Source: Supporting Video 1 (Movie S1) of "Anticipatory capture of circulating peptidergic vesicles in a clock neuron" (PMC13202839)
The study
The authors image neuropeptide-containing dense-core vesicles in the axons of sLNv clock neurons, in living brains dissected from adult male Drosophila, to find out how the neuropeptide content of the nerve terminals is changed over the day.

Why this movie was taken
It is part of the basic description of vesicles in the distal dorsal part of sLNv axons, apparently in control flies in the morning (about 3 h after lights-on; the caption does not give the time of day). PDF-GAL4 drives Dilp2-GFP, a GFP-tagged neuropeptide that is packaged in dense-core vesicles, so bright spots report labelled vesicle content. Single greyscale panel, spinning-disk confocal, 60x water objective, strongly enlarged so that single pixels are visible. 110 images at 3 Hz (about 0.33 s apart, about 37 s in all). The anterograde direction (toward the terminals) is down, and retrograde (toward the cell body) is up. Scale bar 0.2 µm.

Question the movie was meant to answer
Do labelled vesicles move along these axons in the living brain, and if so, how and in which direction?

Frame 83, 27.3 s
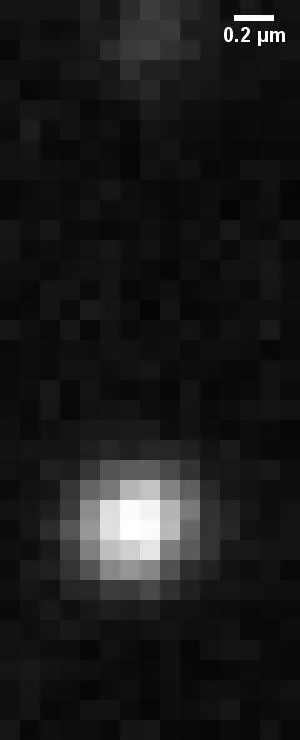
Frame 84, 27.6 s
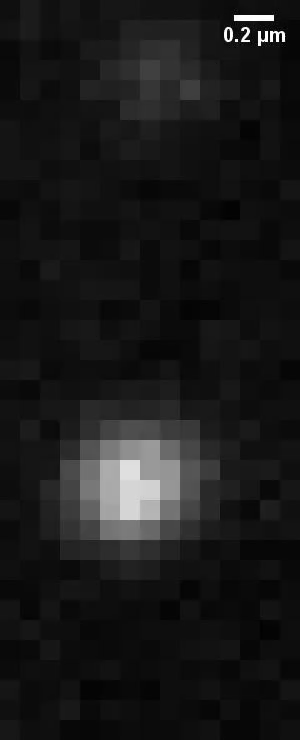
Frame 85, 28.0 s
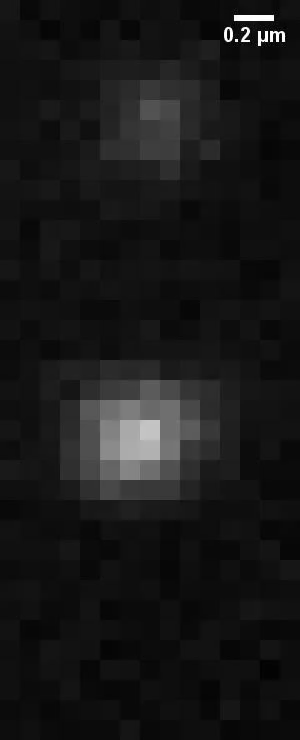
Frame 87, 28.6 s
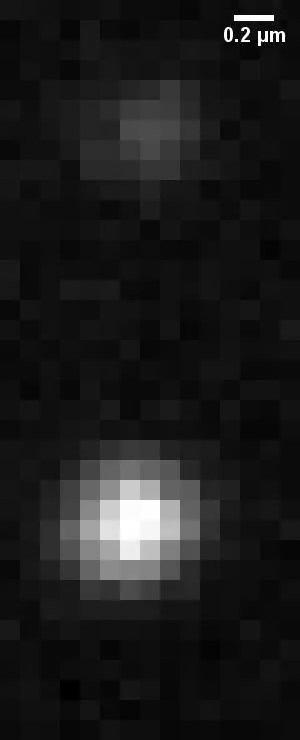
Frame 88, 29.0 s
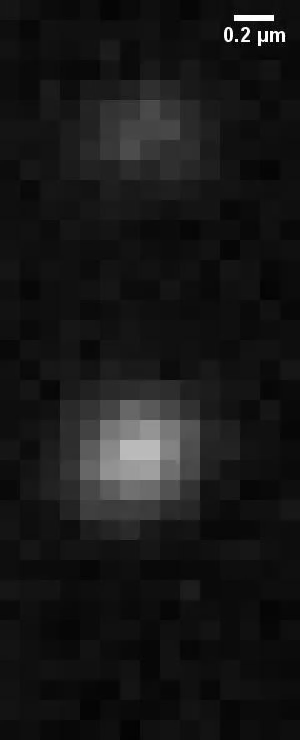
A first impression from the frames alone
A single cargo, or a tightly packed cluster, reverses twice within about 1 s in mid-axon. Frames: after a retrograde run the whole signal moves about 0.45 µm toward the terminals (28.0-28.6 s). It then runs back toward the cell body at about 1.0-1.6 µm/s and passes well beyond its first turning point. No pause longer than a frame separates the phases, and nothing visible is left behind. The faint vesicle in the same view stays within about a pixel, so tissue drift does not explain it. Established: dense-core vesicles can carry both kinesin and dynein, but work cited in the notes (PMC12772503) reports reversal mainly at the ends of axons. Inference: both motors stay attached and alternate. An excursion that short would be lost at slower sampling and would lower apparent net speed. Elastic recoil could explain the first turn back but fits the later overshoot poorly.

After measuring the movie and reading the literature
A vesicle cargo briefly reverses twice in mid-axon
In a fly clock neuron, one bright neuropeptide cargo (a single vesicle or a tight group) heading toward the cell body backed up about 0.4 micrometres, then turned round again within a second and carried on; why it did so was not tested.

What was not tested comes first. The movie shows no motors or microtubules, there is no other movie to check, and the event is 1 of 5 cargoes that could be followed across the view. The cause is therefore inference.

What is seen is clear. In camera pixels of about 0.1 µm, a bright cargo moves toward the cell body to row 21.3 at frame 85, backs up to row 25.7 by frame 87, then runs to row 9.6 by frame 91. The backward excursion is 0.44 µm at 0.4-0.9 µm/s; the steps afterwards are 1.05-1.54 µm/s and then 0.82. A paused vesicle jitters by 0.04 µm.

The main artefacts fail. The faint vesicle about 1.5 µm away shifts by about 0.6 pixel and does not return. Noise shows no repeated frame, and no order of frames 86-88 removes the excursion. A later retrograde vesicle crosses the same stretch on the same line without a zig-zag, so a bend in the axon is not the cause. Local stretch of the axon or a moving microtubule was not tested.

Two measurements go against the simplest reading of one vesicle. Two spots fit better than one in 4 of 8 event frames, against 0 of 4 frames of the later cargo and 2 of 10 other controls. Brightness also swings by up to 1.7 times. It follows position in six frames (r = 0.99) but much less over nine (r = 0.59), so focus is only a partial account. I therefore say 'cargo', not 'vesicle'; a tight pair moving together remains open.

Alternating dynein and kinesin is the ordinary explanation: purified dynein-dynactin and kinesin-3 on one vesicle produce reversals. That both stay attached is untested. Elastic recoil alone fits poorly, because the cargo goes about 1.2 µm beyond its first turning point.

It is not new in kind. The source paper does not discuss reversals within the axon, but its Fig. 3A ZT 3 kymograph has a similar short zig-zag in an anterograde vesicle; Figs. 1 and 4 and the supplement add none. Neuropeptide organelles in mouse brain axons are described as changing direction within an axon, and worm vesicles do so rarely. What remains is one measured example in a clock neuron, at odds only with the summary that such vesicles reverse only at the ends.

Verdict: a true double reversal of a cargo, a new case of a known behaviour. Counting short reversals in the authors' 180-frame recordings would give the missing rate.

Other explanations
(a) Tissue or stage twitch: the faint vesicle about 1.5 µm away shifts about 0.6 px and does not return. Whole-field motion excluded; local axon stretch or a moving microtubule not tested (0.1). (b) Hairpin in the axon: one later retrograde vesicle (1 of 1 on this line) crosses the same rows without a zig-zag (32.0, 27.5, 23.6, 20.0); 0.02. (c) Two vesicles: a pair travelling together is a live possibility and is favoured in 4 of 8 frames, with components 1.7-2.9 px apart in those frames. A pair exchanging brightness is limited to about that separation, so it could shift the centroid by part of 4.4 px but not move the whole spot there and back with nothing left behind (inference); 0.04 as the full explanation. (d) Frame shuffle, duplicate or splice: no sign; 0.01. (e) Elastic recoil after a snag: may help the second turn; the cargo then goes 1.6 µm from that turn, about 1.2 µm beyond the first turning point, which recoil alone fits poorly; 0.05.

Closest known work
Nearest: PMC9718525 (opened): neuropeptide-Y organelles in mouse thalamocortical axons in vivo, within a single axon, 'changed speed, overtook each other, passed by in different directions, changed direction, or paused'. Same: direction change within an axon in living brain. Different: species and cell type; the passages read give no sub-second double reversal. PMC10662051 (opened): vesicles with purified dynein-dynactin and kinesin-3 reverse without regulators; in vitro. PMC12772503 (opened): says vesicles circulate 'only reversing direction at distal axonal termini and the proximal axon'. PMC11423817 (opened): reversals reported primarily at terminals or synapses. PMC11868511 (opened): few reversals within the worm axon. Left as new: one measured sub-second double reversal in an adult fly clock-neuron axon.

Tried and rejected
Rejected: frame duplication or reordering; whole-field drift; axon hairpin. Not rejected: an unresolved pair. Dropped from my first version: that focus explains the brightness swings. The correlation of brightness with row is 0.99 in the six frames 83-88 but only 0.59 over all nine; frame 82 is dim (4538, row 29.8), whereas the later vesicle is at its brightest nearby (2542, row 27.5), so focus explains at most part. Also dropped: that the second component is always weak; it reaches 0.95 of the main one in frame 89. Unsettled: whether the faint anterograde vesicle that meets the cargo at frame 80 joined it. PMC7447270 and PMC2838897 were opened and gave no match for reversal terms; PMC5132087 and PMC13070256 gave nothing on vesicle reversals.

